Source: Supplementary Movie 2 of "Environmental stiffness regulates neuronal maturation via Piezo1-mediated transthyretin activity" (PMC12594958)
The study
The authors culture primary hippocampal neurons from embryonic day 17-18 rats on soft (about 0.1 kPa) or stiff (about 10 kPa) polyacrylamide gels coated with poly-D-lysine and laminin, and test whether substrate stiffness and the mechanosensitive ion channel Piezo1 affect how neurons mature electrically.

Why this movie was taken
It is one of four calcium recordings made at day 7 in culture (control or Piezo1 knockdown, soft or stiff gel). This one shows control neurons on a stiff gel, as labelled in the frame. The legend calls them wild-type controls; in the methods, knockdown controls received Cas9 and tracrRNA without a targeting guide. Cells are loaded with the calcium dye Rhod-4. Intensity is colour-coded (no colour key; background looks blue, brighter areas green to yellow); a calcium rise would appear as a colour change within a cell. Single panel, fluorescence, 63x oil objective, 37 °C, one image every 80 ms for about 40 s; playback 4x real speed. No clock. Scale bar 10 µm.

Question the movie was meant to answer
Do the cells show spontaneous calcium transients during the recording, and if so, which cells and when?

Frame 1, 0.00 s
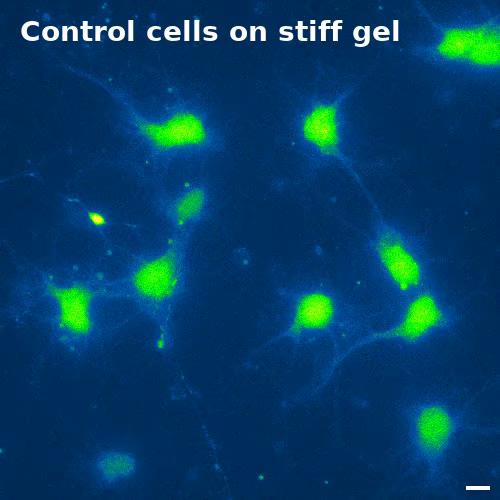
These are embryonic rat hippocampal neurons after a week on a stiff gel, an age at which such cultures are typically extending dendrites and axons and beginning to form synapses. When a neuron fires, depolarization opens voltage-gated calcium channels and calcium enters the soma within tens of milliseconds; pumps, exchangers and stores then clear it over hundreds of milliseconds to seconds. Rhod-4 brightens as it binds that calcium, so imaging every 80 ms should catch transients, though not individual spikes. Piezo1, a stretch-gated cation channel, could link gel stiffness to electrical maturation. In these controls it should be intact, and the recording asks whether they fire spontaneously.

About ten well-loaded somata, roughly 15 µm across, send out tapering neurites. One long process runs from the upper central neuron toward the elongated cell of the right-hand group, but contact does not prove a synapse. Two somata are dimmer, probably from weaker loading or lying out of focus, and a small, intensely bright body with fine processes may be a shrunken, calcium-overloaded cell. Rhod-4 is not ratiometric, so brightness also reflects dye content and cell thickness. This frame therefore sets a baseline for each cell, but cannot show who is active.

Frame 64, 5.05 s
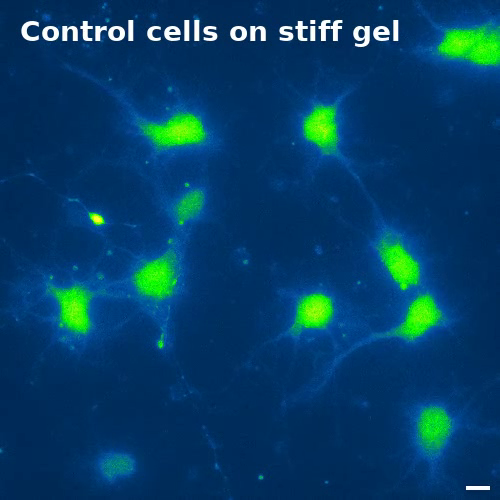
The neurons stay at resting calcium through these first five seconds: no soma, in the left cluster or the right-hand group, brightens and decays as it would after a burst of spikes. Influx through leak and occasional channel openings is presumably balanced by extrusion and store uptake, so Rhod-4 signal holds steady in each cell. Because somatic transients usually decay over hundreds of milliseconds to seconds, this steadiness also indicates that the brighter somata at the start were not caught mid-transient; their differences more likely reflect dye load, thickness or focus.

The small, intense body also keeps its brightness, which argues against a brief firing event and fits sustained calcium overload or concentrated dye. Single spikes giving small or very brief rises could still go unseen, and five seconds is short for week-old neurons, which may fire only sporadically, so this is quiet so far rather than evidence of silence.

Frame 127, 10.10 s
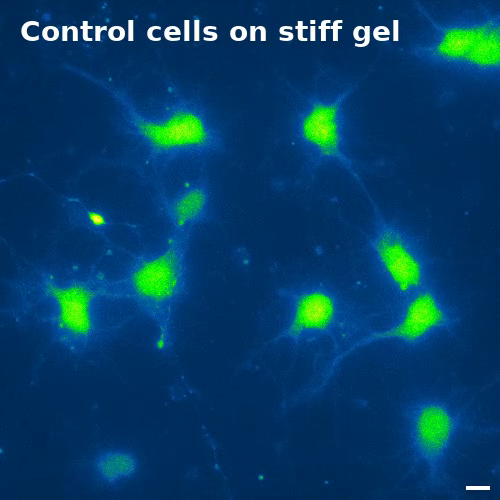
The neurons produce no calcium transient in another five seconds, but their baseline is not perfectly still. Several somata, including the uppermost and outermost cells of the left cluster and the elongated and rounded cells of the right-hand group, creep up by about 2-3% of their Rhod-4 signal. This is too slow for spike-driven entry, which in the authors' soft-gel control recording lifts the soma within about a quarter of a second and then decays over seconds. The creep could be slight calcium loading, but a small focus change or dye behaviour could do the same. The thick processes show no rise, so there is no sign of dendritic entry that fails to reach the soma.

The lack of transients is shared across the field, so no network-wide burst is evident. In older hippocampal cultures, recurrent excitatory synapses drive synchronous bursts that raise calcium in many cells together for a second or more. Here, either the synapses are probably still too sparse or weak to recruit neighbours, or the interval between bursts is longer than the ten seconds seen so far. Isolated spikes could still be missed if each lifts the signal by less than about 4%.

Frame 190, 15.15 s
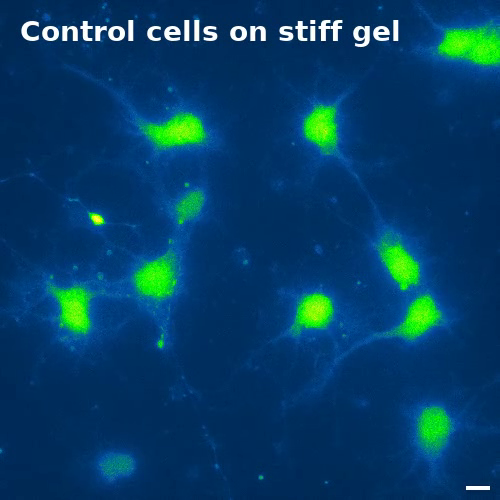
The neurons pass fifteen seconds without a calcium transient. No soma shows an abrupt rise and decay in Rhod-4 signal, including the two cells joined by the long process and the dim soma in the left cluster. The outermost soma of that cluster continues its slow upward creep, now about 6% above its start, while the upper central neuron and the small intense body slip down slightly. A steady climb over many seconds is not what bursts of spikes produce, and slow calcium loading, dye movement or focus could each explain it.

The continuing lack of transients makes frequent bursting less likely, though rare bursts remain possible. At seven days, hippocampal-type cultures have been described as having fewer synapses than older ones and firing mainly single spikes rather than bursts (PMC3873984), so weak activity below the dye's reach is a real alternative to silence. Membrane excitability may be immature, or the cells may be excitable but receive too little synaptic drive; a signal without transients cannot separate these. Intact Piezo1 on a stiff gel is evidently not producing abrupt calcium surges, but a small steady influx, or a slow effect on maturation over days, could go unseen. Linking the quiet to stiffness needs the soft-gel and knockdown recordings.

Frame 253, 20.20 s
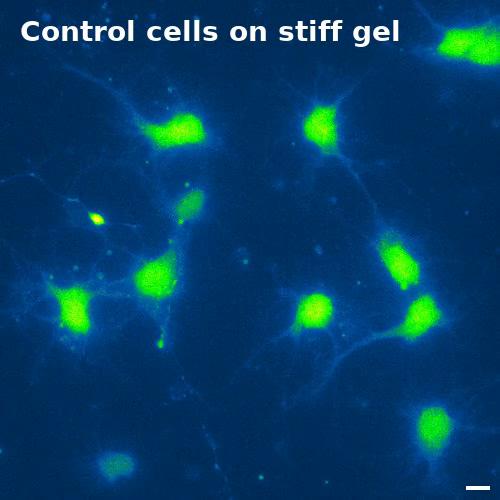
The neurons reach the halfway point without a calcium transient of their own. Near 16.2 s every soma dims by about 2%, and near 19.3 s every soma brightens by about 2% again, the blurred, out-of-focus cell and the small intense body included. The second step could be mistaken for a network burst, but neurons in a burst would rise by different amounts and then decay, whereas all cells here step together by a similar fraction and hold the new level. A change in illumination is the likeliest cause, so neither step is evidence of firing.

The silence is unlikely to mean dead cells: the somata still retain dye and keep intact processes, and cells with ruptured membranes would usually lose it. Dye retention does not prove that they can fire, however; a depolarizing stimulus such as high potassium would test that.

About ten somata watched for 20 s give roughly 200 cell-seconds without a clear transient. If the cells fired independently, this would put the average rate of detectable transients probably below about one per cell per minute. If synapses made them burst together, the field would count as one unit, and a burst every 30 s or so could still be missed.

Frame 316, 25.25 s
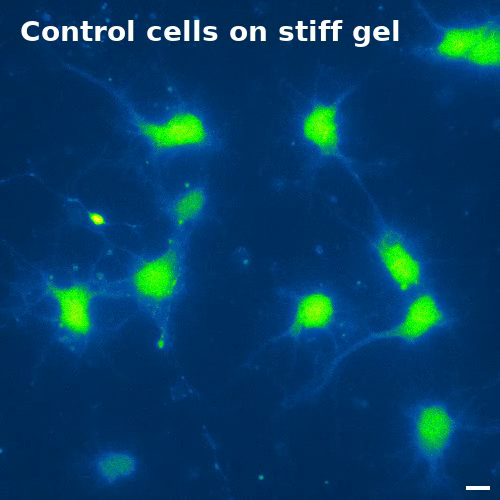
The neurons pass 25 s with no calcium transient; neither the right-hand group nor the left cluster shows a rise and decay of its own. All cells again step down by about 2% near 22.2 s and partly recover near 24.4 s, which, being shared by sharp and blurred cells alike, is best read as illumination rather than a synchronous burst. Beneath this, the rounded soma, the upper central neuron and the small intense body are losing signal slowly, while the left cluster changes less.

The evidence is stronger against slow release events. Calcium released from the endoplasmic reticulum through IP3 or ryanodine receptors often spreads through a neuron or glial cell over several seconds, too long to be overlooked here, yet no soma or thick process shows such a wave. Store release is therefore probably as quiet as spike-driven entry.

Indicator saturation is an unlikely explanation. Rhod-4 binds calcium with a dissociation constant of roughly half a micromolar, well above typical resting levels near 0.1 micromolar, so a sizeable rise should register, as it does in the authors' soft-gel controls. The small intense body is brighter than any soma, showing that the display also has room for one.

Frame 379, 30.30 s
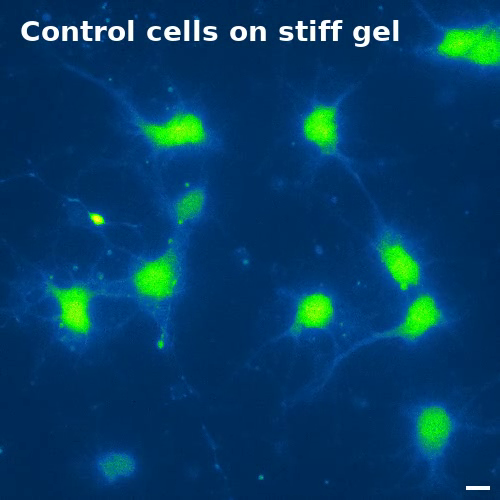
The neurons pass 30 s without a calcium transient, but the right-hand group is not flat. Its rounded soma, elongated cell and neighbour, with the upper central neuron, lose roughly 2-4% of their Rhod-4 signal over these five seconds, while the left cluster loses only about 1%. A gradual one-way fall is not the tail of a transient, since no rise preceded it. Bleaching or a slight tilt of the gel out of focus is likelier than a real fall in resting calcium.

The absence of events also bears on GABA. In many immature hippocampal neurons, high internal chloride lets GABA depolarize the cell and open voltage-gated calcium channels, helping to drive early network events before mature glutamatergic bursting. No such shared, decaying rise appears here, so GABA-releasing inputs may be sparse or inactive, or chloride export may already have made GABA less depolarizing; calcium imaging alone cannot tell these apart.

With roughly 300 cell-seconds now watched, independent cells would probably average fewer than about 0.6 detectable transients per minute each. Synchronous bursts are less constrained: intervals of tens of seconds still fit.

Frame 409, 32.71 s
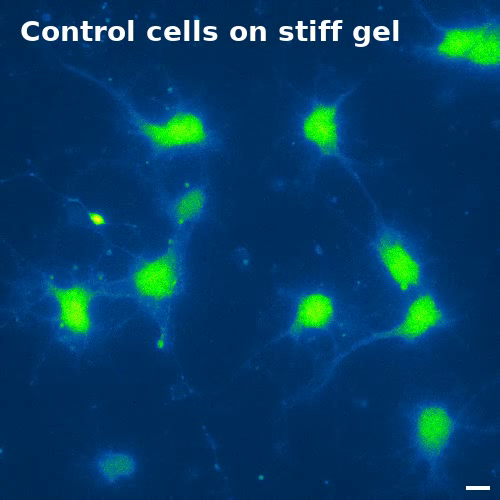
The neurons fire no visible calcium transient in these 2.4 s, though every cell loses signal. Near 31.8 s all somata dim together by about 2%, the dim soma of the left cluster and the blurred cell included, and they do not recover. A simultaneous loss of a similar fraction everywhere points to illumination or focus rather than to calcium being cleared from each cell, which would require an earlier rise. Once that shared step is set aside, no soma brightens on its own, and even a brief rise of about 4% should have shown.

The dim soma is informative because it lies close to its neighbours, apparently in contact with their processes. Neither it nor they brighten, alone or in sequence, so there is no sign of calcium signals passing between them by synapses or, as can happen among immature neurons, by gap junctions. That does not show that they are unconnected: with no cell visibly active, working connections would have had nothing to transmit.

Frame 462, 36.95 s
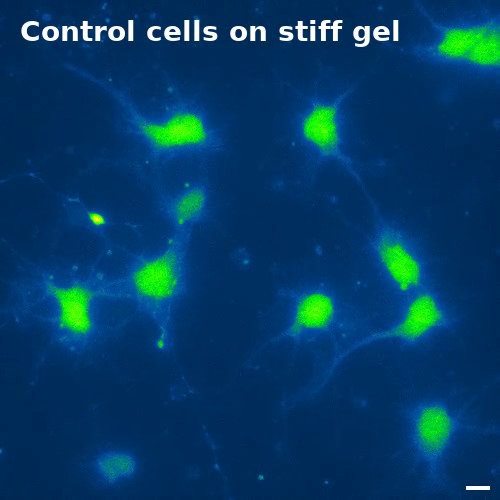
The neurons come to nearly 37 s without a calcium transient. Their signal keeps sinking: the rounded soma, the elongated cell and its neighbour fall by about 4-5% over these four seconds, the left cluster by about 2-4%, and part of this is another field-wide step down of about 2% near 36.4 s. No soma or thick process rises at any point, so the fall is not recovery from firing, and its spread across all cells favours bleaching, focus or illumination over calcium physiology.

So far the answer to the movie's question is that no cell shows a clear spontaneous transient. The cells probably rest below spike threshold, held there by potassium leak and with too little pacemaker current or synaptic input to cross it, though only voltage recording could confirm that. One caution applies to my earlier rates: they counted every soma as a neuron, but without a cell-type marker a few could be glia, so the limit on each neuron's activity is somewhat looser.

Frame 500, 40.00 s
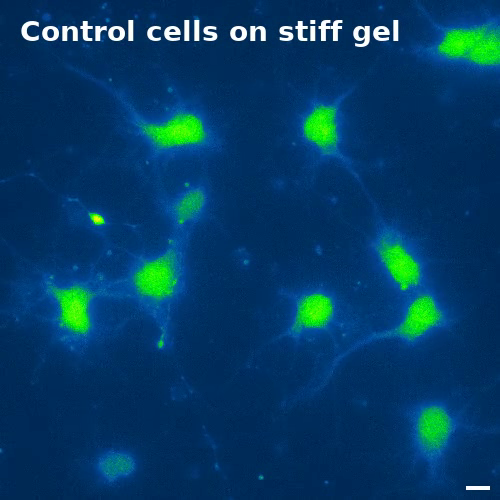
The neurons finish the recording without firing a visible calcium transient. Over these last three seconds all somata drift down by another 1% or so, no soma rises, and no thick process brightens.

The movie's answer is therefore that no cell shows a clear spontaneous transient in 40 s. About 400 cell-seconds put independent cells probably below 0.5 detectable transients per minute each, with rare synchronous bursts and single spikes too small for the dye still possible.

The quiet would fit neurons whose channels or synapses are not yet mature enough to sustain firing. If stiffness delays maturation through Piezo1, soft-gel controls and stiff-gel knockdown neurons should be more active at this age, and in the authors' matching recordings they are: most cells in both show transients, many of them repeatedly, every 3-10 s. Culture age and recording length alone are therefore unlikely to explain the silence. One field per condition still cannot establish the cause, and calcium imaging cannot say whether channels, synapses or both are immature.

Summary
In these week-old hippocampal neurons on a stiff gel, firing would open voltage-gated calcium channels, and Rhod-4 would brighten in the soma before extrusion and store uptake restored rest. Piezo1 should be intact and could add slow calcium entry or influence maturation over days. From 0 to 40 s, none of about ten well-loaded somata, nor the two dimmer ones, showed a rise and decay, and no thick process brightened alone. The baseline did move slowly. Several somata crept up by a few per cent over the first 10-15 s; the right-hand group and upper central neuron then dimmed gradually, and the left cluster mostly after 30 s, leaving cells about 4-17% below their peak. On top of this, all cells stepped together by about 2%: down near 16.2, 22.2, 31.8 and 36.4 s, up near 19.3 and 24.4 s. These steps include the blurred cell, so they probably reflect illumination rather than network bursts. Processes stayed in place, consistent with intact, quiet cells.

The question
No cell showed a clear spontaneous calcium transient, so there is no active cell or event time to name. In the authors' other three recordings, transients rise within about a quarter of a second, usually take about 1-2 s to fall by half, and recur every 2-10 s in active cells; events like these would have been obvious here, and even rises of about 4% should have shown. Smaller single-spike signals could have been missed, and 40 s cannot exclude rare bursts. Most soft-gel control and stiff-gel knockdown cells do show transients, which fits the idea that a stiff gel delays electrical maturation through Piezo1. One field per condition cannot prove it; more cultures and electrical recordings are needed.

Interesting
First, the baseline creeps up and then sinks without any transient. A silent cell in the stiff-gel knockdown recording shows the same slow rise and fall, and other silent cells also dim, so bleaching and focus drift are likelier than a change in resting calcium. I am sure of the dimming, less of its cause. A ratiometric dye, or a calcium-insensitive dye recorded alongside, would separate these.

Second, the small intense body, about 8 by 5 µm, keeps fine processes and stays the brightest object, although it loses about 15% of its signal. It could be a dying neuron with calcium overload, a small glial cell, or a dye-filled swelling on a neurite. I am sure it persists but unsure of its identity. Propidium iodide, a caspase reporter and staining for neuronal and glial markers would test this.

Third, a process from the upper central neuron reaches the elongated cell, and a thin process below the left cluster looks beaded. The beads are already present at the start and do not visibly change, so they could be axonal varicosities or early degeneration, and the contact a developing synapse; both readings are tentative. Synapsin and PSD-95 staining, tubulin staining and paired recording would help.

